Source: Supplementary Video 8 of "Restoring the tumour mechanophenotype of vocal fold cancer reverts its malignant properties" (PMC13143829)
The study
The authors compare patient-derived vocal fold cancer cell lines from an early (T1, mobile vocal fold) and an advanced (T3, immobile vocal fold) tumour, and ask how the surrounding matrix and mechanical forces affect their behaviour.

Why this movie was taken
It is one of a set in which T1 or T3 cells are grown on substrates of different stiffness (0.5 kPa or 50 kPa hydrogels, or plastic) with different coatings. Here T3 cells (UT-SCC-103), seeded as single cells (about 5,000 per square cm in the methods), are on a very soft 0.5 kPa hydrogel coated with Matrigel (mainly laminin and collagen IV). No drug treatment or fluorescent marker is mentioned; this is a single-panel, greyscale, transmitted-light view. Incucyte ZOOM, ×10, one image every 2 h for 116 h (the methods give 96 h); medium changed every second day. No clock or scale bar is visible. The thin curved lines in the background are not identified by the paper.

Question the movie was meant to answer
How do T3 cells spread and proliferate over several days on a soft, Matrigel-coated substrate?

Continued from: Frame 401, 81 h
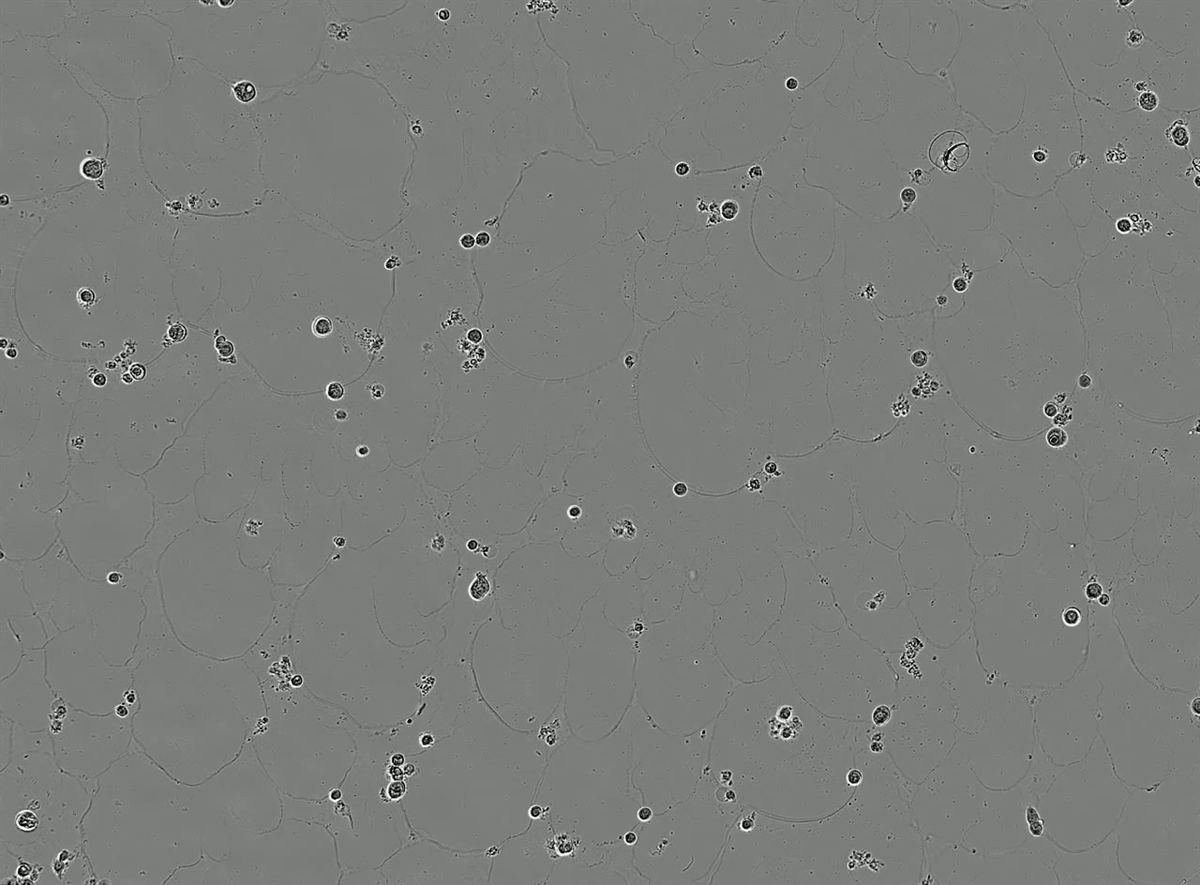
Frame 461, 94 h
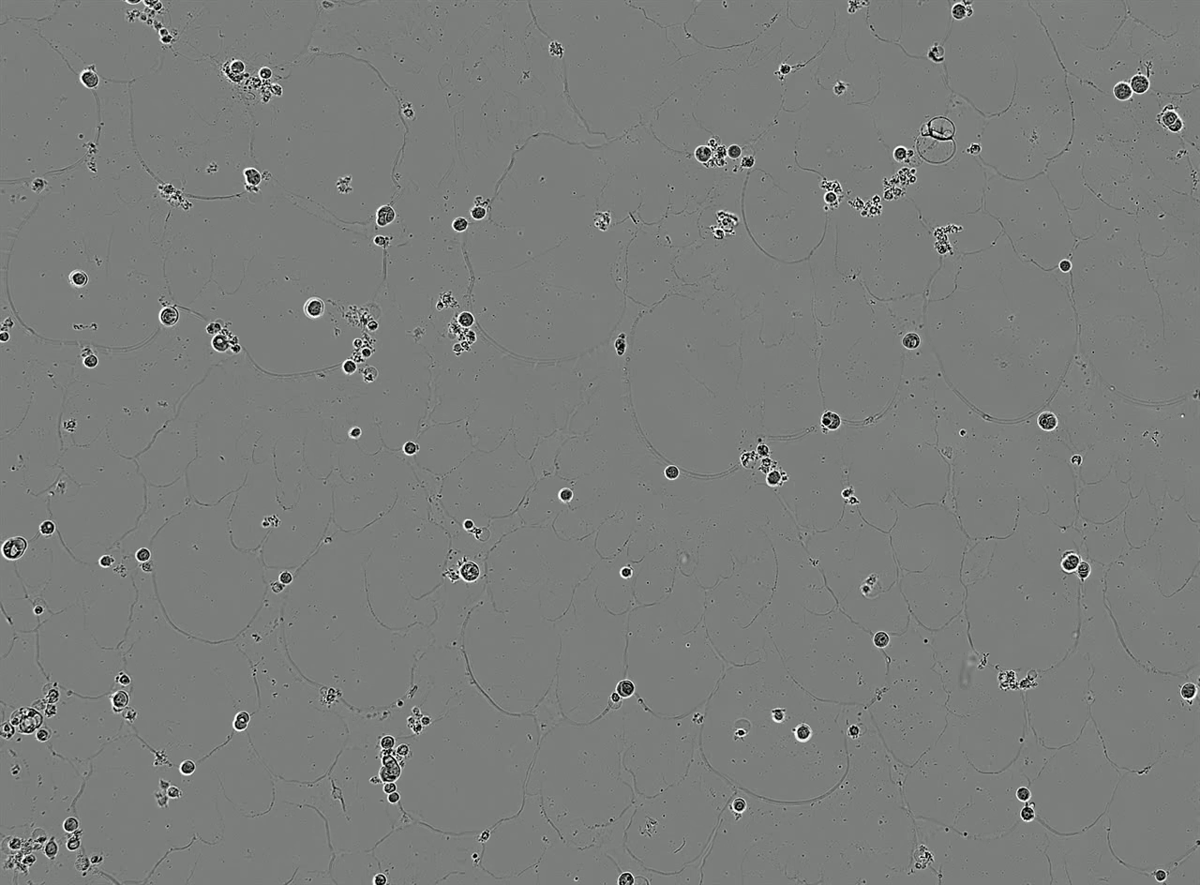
The T3 cells remain so weakly held that most of this interval's rearrangement comes in one step. Between 81 and 92 h most cells keep their places; by 94 h nearly half the bodies have left theirs, granular remnants included, while the curved lines keep their pattern. So widespread a jump points to fluid flow, probably a medium change, rather than migration. Some cells stay put, including a smooth one left of centre and a pair above it, so adhesion varies or the lines shelter some cells.

Slower changes came first. By 85 h a large body right of the upper centre left its granular neighbours and settled on a curved line beside a remnant. Nearby, a cell that had stayed smooth becomes star-shaped with long thin processes from 88 h and is smaller and ragged by 94 h, another probable dying cell on tethers. The lobed aggregate left of centre rounded by about 90 h, consistent with cortical contraction, while a smooth cell in a left-hand cluster became lobed, then granular.

The elongated lower-right pair rounds into two smooth, separate cells by 92 h, so its extension was reversible. Both stay in place through the 94 h flow, so they remain anchored. No clear division appears.

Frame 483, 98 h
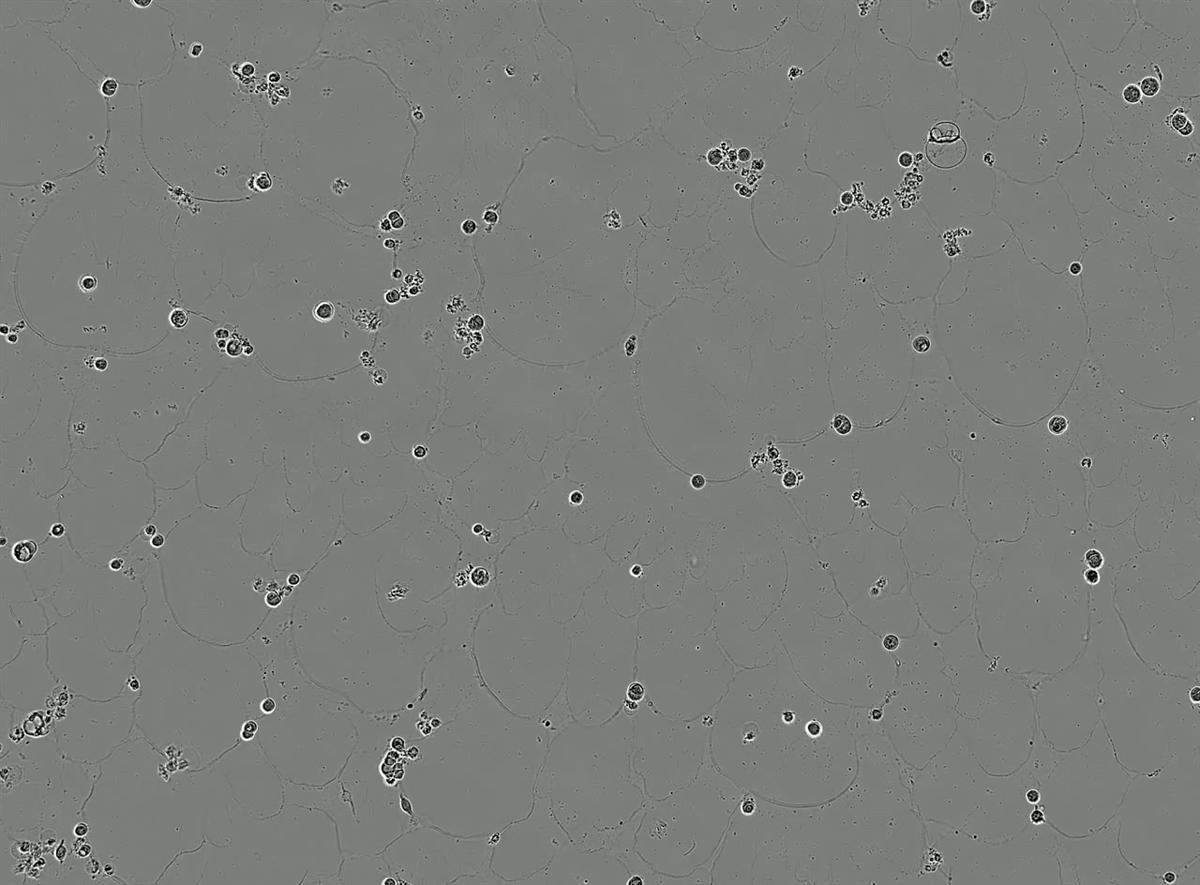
The T3 cells remain poorly anchored after four days, but two now show new extension. Below the compact group left of centre low in the field, a round cell at the group's edge is probably the one that by 98 h has moved off slightly and become a spindle with two tapered ends beside a curved line. At lower right, the lower of the two cells that kept their place through the flow has a short stalk toward its neighbour and, by 98 h, a pointed edge along a curved line. Actin-driven extension guided by the lines is plausible for both. However, earlier points and spindles rounded up or died, so deformation or shrinkage remain possible.

Elsewhere, transport still looks mostly passive. By 96 h, a smooth cell left of centre and its granular companions have moved several diameters together, and a granular remnant has come to rest against the upper-central group. Dead material cannot crawl, so flow or drift is likelier than migration.

One large upper-left cell opens into two or three lobes from 96 h, through division, rotation or loosening of overlapping cells. A right-hand pair swivels but stays joined. There is still no lamella and no net sign of proliferation.

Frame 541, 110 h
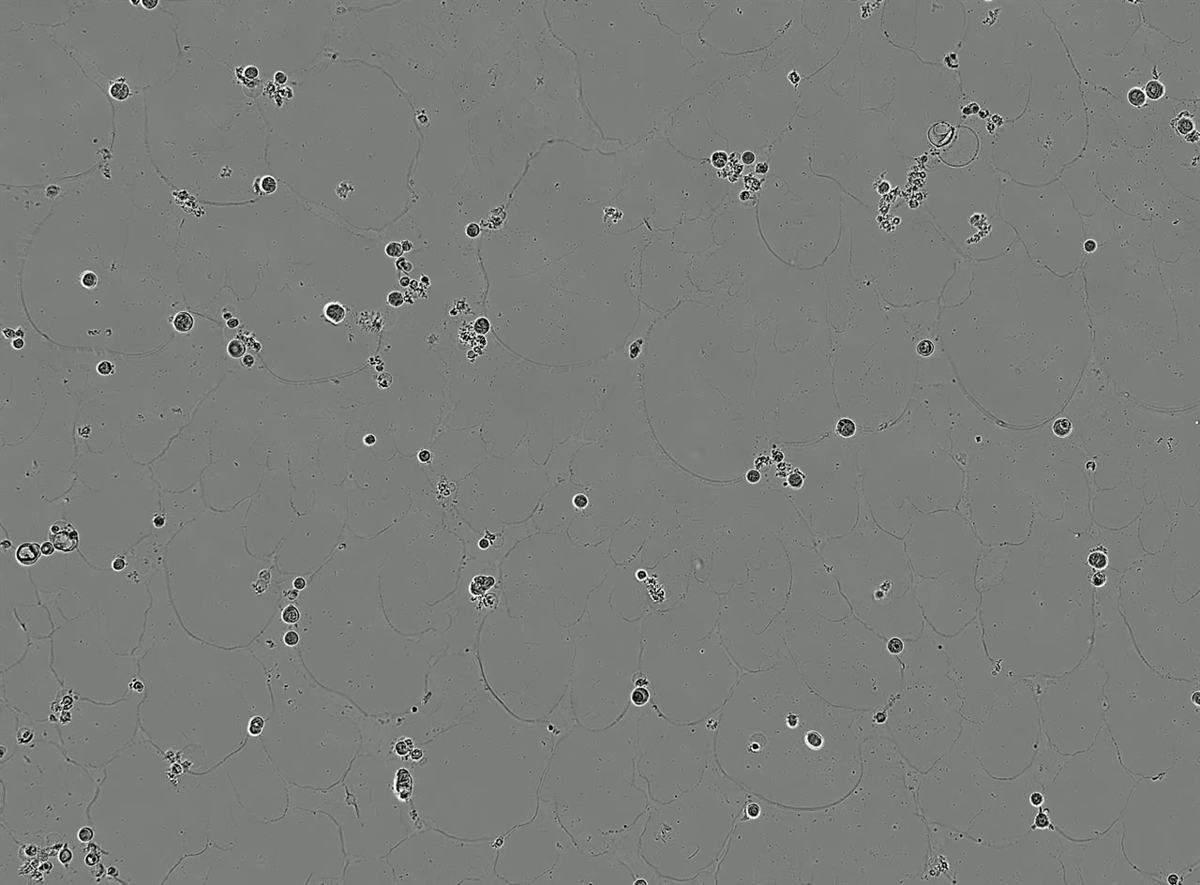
Most T3 cells again fail to keep a foothold, but one is now extending steadily. At lower right, the cell with the stalk and pointed edge draws out one corner along a curved line by 102 h and a second by 108 h, and is triangular at 110 h while its neighbour stays round. Slow growth of several corners around an intact body fits integrin adhesion with actin-driven protrusion better than shrinkage.

By contrast, the spindle low in the field has rounded by 100 h and is no longer separate by 102 h. It probably joined the neighbouring group, which is now an elongated compact mass, so its shape was short-lived.

Cells still gather. One on the central curved line moves along it and joins a partly granular group by 102 h. Crawling along the line or pulling by contacts is plausible, but passive drift remains likely elsewhere: a vacuolated, probably dead body leaves the lower-left group after 100 h and rests beside a ringed cell by 104 h.

Death persists into late culture. A cell left of centre on a curved line looks intact until 108 h and is granular by 110 h, as in apoptosis. Nearby, a smooth isolated cell becomes angular from 104 h; blebbing or weak protrusion could explain this. No convincing division appears.

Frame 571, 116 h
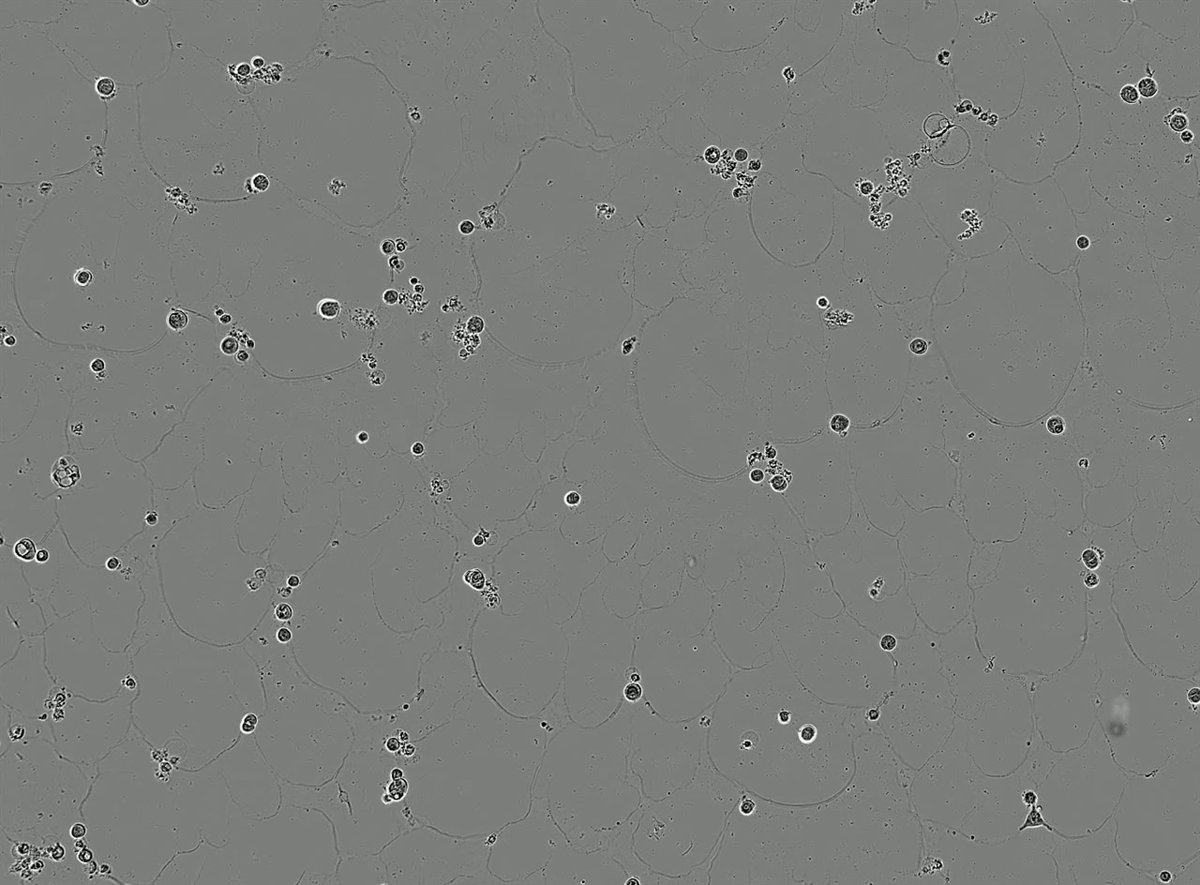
One T3 cell at lower right is finally flattening, the best candidate for lasting spread in this movie. Already triangular at 110 h beside its round neighbour, it lengthens its corners at each step, and by 116 h its body is broader with little bright rim and two long corners lie along curved lines. It has extended over some 14 h while its dark area grew, so integrin adhesion with actin-driven protrusion fits better than the tethers of dying cells, whose cores shrank. It is one of the two cells that have stayed near this meeting point of lines since early in the culture, flattening briefly at 22 h and elongating from 55 to 90 h, so local anchorage there is probably better.

The rest stay loosely held. At left, the ringed cell swings under the vacuolated body by 114 h, and by 116 h the two have parted. A round cell and granular companion leave the centre by 114 h; a similar pair appears well to the upper right at 116 h, probably carried by fluid. The elongated mass low in the field has opened into lobes, so compaction is reversible.

At 116 h, rounded survivors and remains dominate, with no net proliferation evident: Matrigel ligands did not produce general spreading on this soft gel.

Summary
T3 carcinoma cells normally spread when integrins grip the matrix and actin extends the edge while myosin pulls on it. On this soft gel that sequence almost never took hold, and contacts between cells dominated instead. At 0 h nearly all cells were round, singly or in small groups. From 6 to 20 h several groups compacted into smooth bodies, probably through cadherin contacts tightened by actomyosin, but many later reopened. Death was visible by 4–8 h and continued beyond 100 h. Isolated and grouped cells broke into granules, resembling apoptosis, perhaps from poor anchorage; four became star-shaped first (37, 59, 73 and 88 h) and then shrank, so their processes were probably tethers. The clearest divisions came early (by 4 and 8 h, perhaps 12 h); the two-cell bodies at 31, 37 and 61 h were earlier pairs reopening. Around 94 h living cells and remnants moved together, suggesting fluid flow over weakly attached cells. The exception was a lower-right pair where curved lines meet: one cell flattened briefly at 22 h, both lay elongated from about 55 to 90 h, and one spread slowly from about 102 to 116 h.

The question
T3 cells hardly spread and showed no net proliferation on this substrate. The movie answers clearly for spreading: cells are round at 0, 24, 41 and 81 h, and the lower-right pair is the only convincing exception to rounding that lasted. It answers partly for proliferation. Automatically counted round bodies fall from about 180 at 0 h to 110 at 31 h and 80 at 92 h, while granular remnants accumulate; the flow at 94 h then brought in more bodies. Merging, overlap, detachment and 2 h sampling can hide divisions, and the count does not prove viability. The movie alone cannot show why. In companion movies, the same cells on Matrigel-coated plastic cover nearly the whole field by 92 h, so Matrigel and the cell line permit growth. On the 50 kPa Matrigel gel and the 0.5 kPa collagen–fibronectin gel, coverage rises only modestly. These single fields therefore do not separate softness from other features of the gels, such as how much ligand binds.

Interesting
1. Spreading at the curved lines. The lower-right pair stayed near a meeting point of lines from about 4 h, and a small two-pointed spindle low in the field lay on another line at 2 h and again from 20 to 33 h. The lines might offer firmer or denser ligand. Confidence is low to moderate: few cells, one field. Laminin and collagen IV staining, stiffness mapping by atomic force microscopy and integrin blocking would test this.

2. Survival without spreading. Two smooth, isolated bodies left of centre keep nearly the same places while others die: a small cell from 0 to 116 h, and a larger one that formed from a small cluster by about 10 h and may hold more than one cell. Some cells may resist anoikis or be quiescent. Confidence is moderate that they persist, low on mechanism; shape alone does not prove viability. Caspase and viability dyes, EdU, and replating on plastic would test this.

3. Swollen, thin-rimmed bodies. One at upper right is vacuolated by 2 h, roughly doubles in width from 24 to 81 h while its compartments rearrange, and by 116 h is two joined sacs. It may be a membrane sac left by a dying cell; detached mammary epithelial cells can die by non-apoptotic routes including entosis and necrosis (PMC4669778). Confidence is moderate that it is degenerating, low on how. Membrane dye, propidium iodide and confocal imaging would show whether it is sealed and nucleated.

